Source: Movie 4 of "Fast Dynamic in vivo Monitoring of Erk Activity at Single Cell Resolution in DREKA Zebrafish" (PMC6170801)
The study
The authors make a transgenic zebrafish (DREKA) carrying a live reporter of Erk kinase activity and test it with wounding and with drugs that act on the pathway.

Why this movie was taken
It is a long recording from the laser-wounding experiments. A 72 hpf DREKA embryo, anaesthetised and embedded in agarose, was wounded in the muscle by laser illumination; no inhibitor is mentioned. The ubiquitin promoter drives ERK-KTR-Clover, shown in gray. The reporter is mainly nuclear when Erk is inactive and mainly cytoplasmic, sparing the nucleus, when Erk is active. Single panel, confocal, 40x objective. The white ellipse marks the wound; red and green arrows mark muscle cells, the yellow arrow skin cells. Recording began about 40 s after the wound appeared; the printed clock runs from 0 to about 2 h 30 min. The caption gives 2.58 s between images, which does not fit the file's frame count, so use the clock. Scale bar 25 µm.

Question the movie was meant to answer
Does reporter localization change in cells around a muscle wound, and if so where, when and for how long?

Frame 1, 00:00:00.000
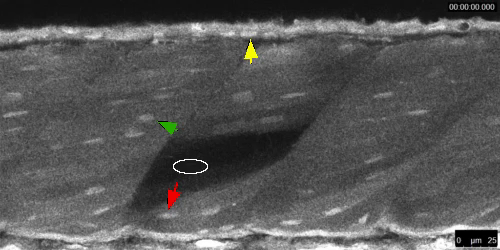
This is the trunk muscle of a 72 hpf zebrafish: elongated fibres run between slanted connective-tissue sheets, the myosepta, beneath a thin skin. Each fibre anchors at both ends, and at this age most fast fibres are multinucleate. Every cell should express ERK-KTR-Clover. When Erk is inactive the reporter stays in the nucleus; active Erk phosphorylates it, favouring export to the cytoplasm, so the nuclear-to-cytoplasmic balance reads kinase activity within minutes. The experiment asks whether damaged muscle makes its neighbours, or the overlying skin, activate Erk, as wounded epithelia do elsewhere.

About 40 s after injury, the targeted fibres have lost nearly all reporter signal. The dark territory extends far beyond the wound ellipse and ends along slanted borders that look like myosepta, suggesting that whole fibres were affected; Clover probably leaked through torn membrane or was bleached as it diffused through shared cytoplasm, and this frame cannot separate the two. Surrounding muscle still appears largely Erk-inactive: elongated nuclei, including those at the red and green arrows, are brighter than their cytoplasm. Nuclei just above the damaged fibres show weaker contrast, but without a pre-wound frame that is no evidence of a response. The skin is bright and crowded, yet several of its nuclei, including those around the yellow arrow, are also somewhat brighter than the cytoplasm, so most of this skin probably starts Erk-low too.

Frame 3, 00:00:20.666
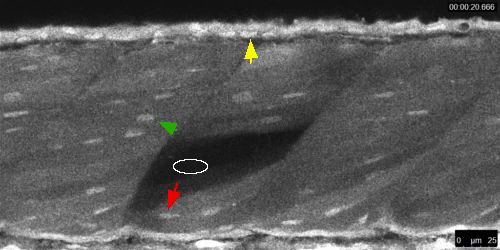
About a minute after injury, the surrounding muscle shows no Erk response yet. Nuclei at the red and green arrows, most others in the neighbouring segments, and the fainter ones just above the damaged fibres all keep the contrast with their cytoplasm that they had at the start. That does not rule out signalling: even if damage cues are already reaching these cells, the Ras-Raf-MEK-Erk cascade and then reporter export usually take minutes to show in a KTR.

The damaged fibres stay dark, with nearly the same sharp borders. Neighbouring fibres therefore are not visibly refilling them with reporter or losing their own, which suggests that the bordering membranes are intact and that the loss is confined to the fibres hit. This fits both leakage and bleaching. Skin nuclei at the yellow arrow also remain brighter than their cytoplasm, so neither tissue has visibly switched state.

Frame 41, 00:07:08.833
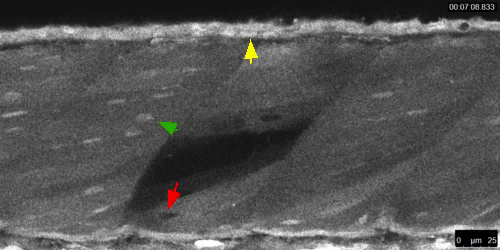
Muscle fibres next to the damaged ones have switched on Erk and exported the reporter from their nuclei. The nucleus just above the damaged fibres starts to fade by clock 0:41 and is level with its cytoplasm by about 1:15; the red-arrow nucleus follows at about 1:50, some two and a half minutes after injury. Both are clearly dark by 2:50 and stay so through 7:08. Bleaching or focal drift would not readily turn bright nuclei dark within fluorescent cytoplasm.

Higher in the same segment, and low in the opposite segment, other nuclei fall a little later and become only slightly darker than their cytoplasm at about 5 min. Among the cells that respond, the fall comes later with distance, as if a cue spread outward at very roughly 30 µm per minute. Across the other myoseptum, the green-arrow nucleus stays bright although it lies only about 20 µm from the damage, so the cue does not simply follow distance; the myosepta probably restrict it, unevenly. Such speed suggests a ready-made signal, perhaps ATP or growth factor released by damage, rather than new transcription. Most skin nuclei stay bright, but at least one, above the opposite segment, turns dark at about 6 min, the first sign that skin responds too.

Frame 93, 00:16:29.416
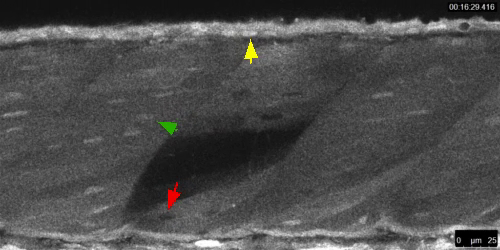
Erk activity is sustained beside the damage, but a little farther away it proves to be a pulse that is then repeated. The red-arrow nucleus and the one just above the damaged fibres stay dark throughout, weakening only slightly around 13 min, so MEK input there is probably still outweighing the phosphatases that inactivate Erk and allow the reporter back into the nucleus. Nuclei higher in the wounded segment, which had dipped at about 5 min, instead refill until they are level with their cytoplasm or slightly brighter at 10 to 14 min. Then, from about 14 to 15 min, they empty again and are clearly dark by 16:29, more deeply than the first time.

This renewed export reaches farther than the first. Across the myoseptum, the green-arrow nucleus, steady until about 15 min, has lost over half its contrast by 16:29. The coincidence suggests a fresh round of signalling from the injured region rather than one cue creeping outward; what released it is not visible.

The damaged fibres remain dark with sharp borders, showing no visible refilling. In the skin, a few nuclei above the muscle are dark by now, while those at the yellow arrow remain bright.

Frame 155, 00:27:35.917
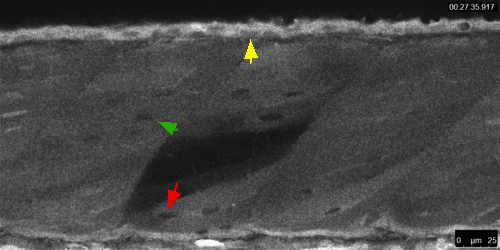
A second, broader round of Erk activation sweeps through the wounded segment and both neighbouring ones, and the skin now joins it. The green-arrow nucleus becomes level at about 17 min and dark by 20; its neighbours across the myoseptum follow by about 19 to 21 min, as do most low nuclei in the opposite segment and one of its upper ones, while another upper nucleus only fades. Nuclei high in the wounded segment lead at about 16 to 17 min. Half-fall times tend to lengthen with distance from the damage, with much scatter, so a spreading or relayed cue fits better than a simultaneous trigger. A focal shift would not invert contrast while the damaged region stays sharp.

Each nucleus switches within a few minutes. Because cells near the wound are responding for the second time as the green-arrow cells respond for the first, the delay reflects a later, stronger pulse rather than a slow kinase cascade. Nuclei beyond the next myoseptum, two segments from the wound, remain bright.

Most skin nuclei around the yellow arrow, bright until about 20 min, turn darker than their cytoplasm by 22 to 26 min; a few between them stay bright, which argues against blur. Skin therefore responds, probably to the same cue arriving later. Erk stays active beside the wound.

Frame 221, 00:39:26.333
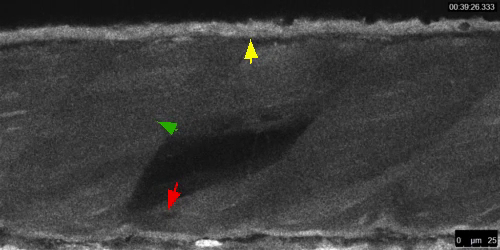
Erk activity is now falling in most responding muscle and in the skin, and the reporter is returning to the nuclei. Muscle across the myosepta recovers first: nuclei around the green arrow are about half way back by 31:33 and level with their cytoplasm by roughly 37 to 43 min, as are several low nuclei in the opposite segment by about 40. Higher in the wounded segment, nuclei are still fading from dark at 39:26. The red-arrow nucleus is weaker but still darker than its cytoplasm, and the nucleus directly above the damaged fibres remains distinctly dark.

Export therefore lasts about 20 to 25 minutes in the cells around the green arrow, but already more than 37 minutes beside the damage. Cells nearer the injury probably receive a stronger or longer-lasting cue; as it is cleared, phosphatases would overtake MEK. Level contrast means partial return, not proof of full inactivation, but the staggered order and the still-bright nuclei two segments away favour signalling decline over focus.

Skin nuclei near the yellow arrow lose their darkness over the same period and are mostly near level by 40 min. The damaged fibres are not refilling.

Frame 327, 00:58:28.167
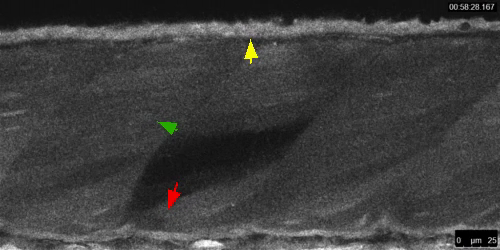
Erk activity beside the wound has now fallen far enough to erase the last clear inversions. Nuclei high in the wounded segment become level with their cytoplasm at about 46 to 48 min, the red-arrow nucleus at about 50, and the nucleus directly above the damaged fibres last, at about 58. Counting from the first export, the reporter has been out of these wound-side nuclei for nearly 50 to 57 minutes. Phosphatases have probably overtaken a waning MEK input, so import has caught up with export.

Most nuclei that responded do not stop at balance. By 58:28 those around the green arrow, high in the wounded segment and low in the opposite one are slightly brighter than their cytoplasm again, though far less than before they responded. Residual Erk activity could hold them there, and the weak contrast makes single nuclei uncertain. The persistently bright nuclei far from the wound show that nuclear reporter is still detectable.

The damaged fibres remain without reporter, showing no clear refilling or repair. In the green-arrow segment, a spindle-shaped patch beside the myoseptum grows dimmer than its neighbours; it could be a fibre leaking or bleaching faster, or one leaving the plane. Skin nuclei stay close to level.

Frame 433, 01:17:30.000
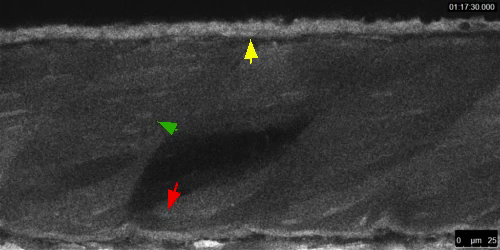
Muscle that had responded is moving steadily past the balance point toward its resting, Erk-low state. Continuing the rise that began before 58 min, nuclear contrast keeps climbing, so that by 1:14 to 1:17 elongated nuclei around the green arrow, high in the wounded segment, low in the opposite segment and at the red arrow are all visibly brighter than their cytoplasm. Even the nucleus just above the damaged fibres, the last to recover, is now slightly bright. Phosphatases have probably outpaced the remaining MEK input, so less reporter is phosphorylated and import exceeds export.

This recovery is much slower than activation: nuclei emptied within minutes but take tens of minutes to regain contrast. Residual Erk activity may be decaying slowly, although limited nuclear import could contribute. The rise is smooth and shared by nuclei in all three segments, which focal drift would not readily produce.

The damaged fibres remain depleted, with no refilling or repair evident. The dimming spindle-shaped patch in the green-arrow segment is now about a fifth darker than the muscle around it, so a second, slower loss of reporter is occurring there, from leakage, faster bleaching or movement out of the plane. Skin shows no new Erk response.

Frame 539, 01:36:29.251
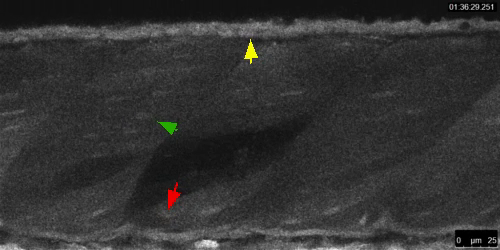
Erk activity keeps declining in muscle that had responded, with no sign of a second round in this interval. Nuclei high in the wounded segment, low in the neighbouring segments and around the green arrow all stay brighter than their cytoplasm, and the contrast inches up. Import therefore probably exceeds export across several segments, as expected if the wound cue has been cleared. Recovery is not uniform, but it does not lag at the wound: the red-arrow nucleus and its lower neighbour have regained most of their starting contrast, whereas nuclei around the green arrow have regained only part of theirs. The cells that kept Erk on longest are thus not held in a visibly active state.

The damaged territory looks less uniformly dark by 1:36, with faint patches inside that first appear at about 1:35. Neighbouring fibres shifting into the plane or cells entering could explain this; it does not show repair. The spindle-shaped patch across the myoseptum remains dim. Most skin shows no new response, although one skin nucleus above the opposite segment, among the first to darken after the wound, briefly darkens again at about 1:30; a single cell cannot show whether the wound caused it.

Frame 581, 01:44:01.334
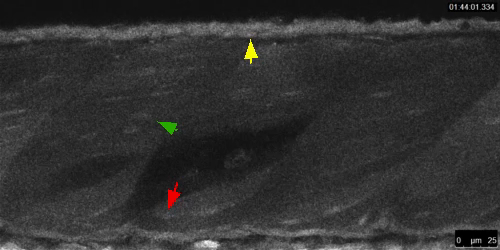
At least one motile cell now appears to occupy the damaged territory. The faint patch there at 1:36 becomes a discrete, irregular body that extends lobes, rounds up and spreads again over one to two minutes, while staying in roughly the same place. A muscle fibre shifting into focus would not remodel like this, so it supports cell entry over the fibre shift I offered earlier. A macrophage or neutrophil is likely, probably probing or clearing debris, but a muscle precursor is possible: the ubiquitin promoter does not identify cell type, and no uptake is visible. A smaller, fainter patch near the lower edge of the damage may be a second cell. The surrounding fibre remains remain depleted, so this is infiltration, not refilling.

Neighbouring muscle stays largely Erk-low. Nuclei higher in the wounded segment and around the green arrow remain modestly brighter than their cytoplasm, with no renewed export as this cell becomes active. Skin shows no resolvable Erk change.

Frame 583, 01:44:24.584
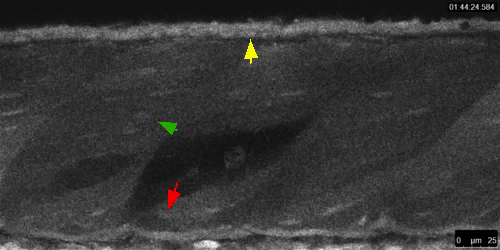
The cell inside the damaged territory keeps remodelling its surface without travelling far. In 23 seconds its irregular, lobed outline becomes a more compact, rounded body, while its centre shifts by only a fraction of its own width. Actin-driven protrusion and retraction could change its shape this quickly, which fits a leukocyte probing or handling debris, although a muscle precursor is not excluded. Its interior is uneven, with darker spots inside a brighter rim. Those spots could be vacuoles, ingested material or a reporter-poor nucleus, so this cell's own Erk state cannot be read. The fainter patch near the lower edge of the damage stays in place and shows no comparable remodelling.

Muscle Erk activity shows no resolvable change, as expected over an interval shorter than the minutes that reporter export took earlier. Nuclei higher in the wounded segment, around the green arrow and at the red arrow remain brighter than their cytoplasm, and the surrounding fibre remains are still depleted. Skin shows no resolvable response.

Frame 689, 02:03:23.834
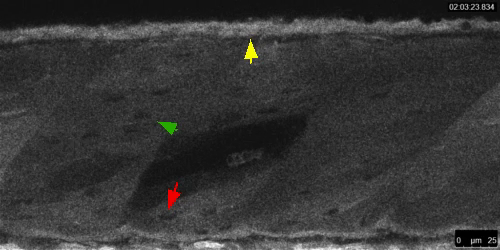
Muscle has switched Erk on again, in a faster and wider sweep. Nuclei still bright at 1:50 are nearly level at 1:54, dark by 1:57, and many remain dark at 2:03. The timing is ordered: the nucleus just above the damage falls by about 1:53:40, those at the red and green arrows by about 1:54, nuclei some 60 µm away by 1:55, and the farthest, weaker responders by 1:56 to 1:58. That is a spread of roughly 30 µm per minute, so a new cue from the damaged region fits better than a trigger shared by the whole trunk. Nuclei two segments away, beyond the green-arrow segment, stay bright. A few skin nuclei darken from about 1:58, fewer and more weakly than after the wound.

Inside the damage, a large bright mass and a separate slender body at 1:50 come together; the mass condenses at 1:53 to 1:54 and breaks into two or three bodies as the sweep begins. They fade by about 2:00, and a vacuolated body appears along the lower edge. More than one leukocyte may be present. A burst of released signal from this activity is possible but unproven. At about 2:02 the muscle along the upper edge of the damage shifts by a few micrometres while most tissue stays still. The damaged fibres remain depleted.

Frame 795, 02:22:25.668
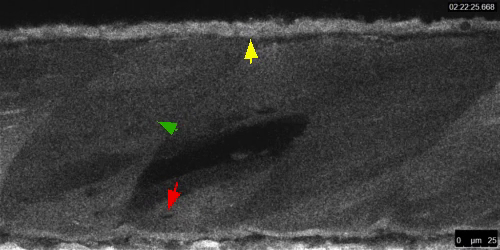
The renewed Erk activity is ending in most muscle, with inactivation latest near the damage. Nuclei around the green arrow and higher in the wounded segment stay darker than their cytoplasm until about 2:12, weaken by 2:16 to 2:19 and are close to level, though still slightly dark, at 2:22. The red-arrow nucleus, the one just above the damaged fibres with a fainter one beside it, and one low in the green-arrow segment remain clearly dark. Export has thus lasted almost half an hour in many cells, and although this sweep crossed the tissue within a few minutes, it ends unevenly, as the earlier one did. Cells beside the wound probably still receive extra MEK input or have weaker negative feedback.

The vacuolated material in the damage becomes two rounded, bright-rimmed profiles, then flatter, smaller ones, so one cell may be dividing its lobes between planes; two cells are equally possible. A bright body appears in the skin at about 2:10 and moves some 35 µm toward the yellow arrow by about 2:20 before fading, perhaps a patrolling leukocyte; it does not report skin Erk. The damaged fibres remain depleted.

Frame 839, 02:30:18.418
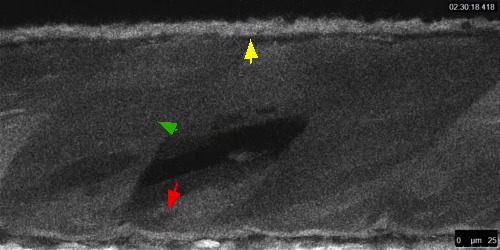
Erk activity has faded in most muscle but persists in a few cells, mainly against the damage. Nuclei around the green arrow and high in the wounded segment finish returning to level between about 2:23 and 2:30, without becoming clearly bright, so their return to rest is incomplete. The red-arrow nucleus weakens only slightly and is still distinctly darker than its cytoplasm at 2:30. The nucleus just above the damaged fibres is unchanged, with a fainter dark one beside it, and one nucleus low in the green-arrow segment also stays dark. Activity again persists longest close to the wound, which supports a lingering local input there, though not one confined to the wounded segment.

The two profiles inside the damage become one elongated body with a thin extension by about 2:25, then more compact. This fits one lobed cell, but separate bodies were seen earlier, so two remain possible. A leukocyte is likely; in larval zebrafish muscle, probable neutrophils enter wounds within two hours [PMC4920144], so a macrophage is not the only candidate. The fibre remains around it stay depleted, and no repair is evident within two and a half hours. Skin shows no clear new response.

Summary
Damaged muscle signals to its surviving neighbours and to the overlying skin, which activate Erk and export ERK-KTR-Clover from their nuclei, in repeated rounds. At 0:00 the damaged fibres are already depleted of reporter, while most nuclei in surrounding muscle and several in skin are bright, meaning Erk-low. Nuclei beside the damage become level at about 1 to 2 min and are dark by 2 min 50 s; slightly farther ones dip at 5 min and recover by about 13 min. From about 15 to 21 min a broader round empties these nuclei again, crosses both myosepta to reach the green-arrow cells, and reaches most skin near the yellow arrow by 22 to 26 min. Green-arrow cells return to level by about 37 to 43 min and cells at the wound by about 50 to 58 min; nuclear brightness then rises steadily until 1:44.

One or more motile cells, probably leukocytes, enter the damage from about 1:36. Between 1:53 and 1:58 Erk switches on once more, spreading outward from the damage, and it fades unevenly from about 2:12. Nuclei at the red arrow and just above the damage remain dark at 2:30. Repair is not demonstrated.

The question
Yes, in both muscle and skin. Reporter leaves nuclei beside the damage within about two minutes (bright at 0:00, dark at 2:50 and 16:29) and stays out for nearly 50 to 57 minutes. Cells across the myosepta respond at about 16 to 21 min, for about 20 to 25 minutes. Skin nuclei respond mostly at 20 to 26 min, a few from about 6 min, and are mostly near level by 40 min; some never respond. Nuclei beyond the next myoseptum on the green-arrow side stay bright throughout. A later sweep begins at about 1:53 and lasts about half an hour in most muscle; its end beside the wound lies beyond the recording. This movie has no pre-wound baseline, unwounded control or inhibitor, but in a companion recording of a younger fish given the MEK inhibitor trametinib, muscle nuclei stay bright after wounding, which supports reading the inversion as MEK-dependent.

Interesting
First, the response is pulsed. Cells near the wound respond, partly recover and respond again before 20 min, and a further sweep comes at 1:53. The pulses are fairly certain, their triggers unknown. The last sweep moves outward at roughly 30 µm per minute and begins as a cell in the damage condenses and breaks into several bodies; a burst of signal from there is possible, but contraction or imaging stress is not excluded. Calcium and ATP imaging, unwounded fish imaged identically and leukocyte depletion would test this.

Second, each cell switches quickly once reached, later with distance, and stays on longest beside the damage. This suggests a threshold response to a spreading or relayed cue; confidence is moderate, because myosepta and scatter between cells also matter. Blocking purinergic or growth-factor receptors while mapping activation time against distance and segment borders would test it.

Third, a lobed, vacuolated cell occupies the damage, and the depleted territory is narrower at 2:30, by about a third near the original wound. Debris clearance by a macrophage or neutrophil is likely; the narrowing could be fibre collapse, neighbours moving in or focal drift, so confidence there is low. A spindle-shaped patch across the myoseptum also slowly dims, perhaps a fibre leaking or bleaching. Leukocyte and muscle-precursor reporters, a membrane marker and z-stacks would distinguish these.

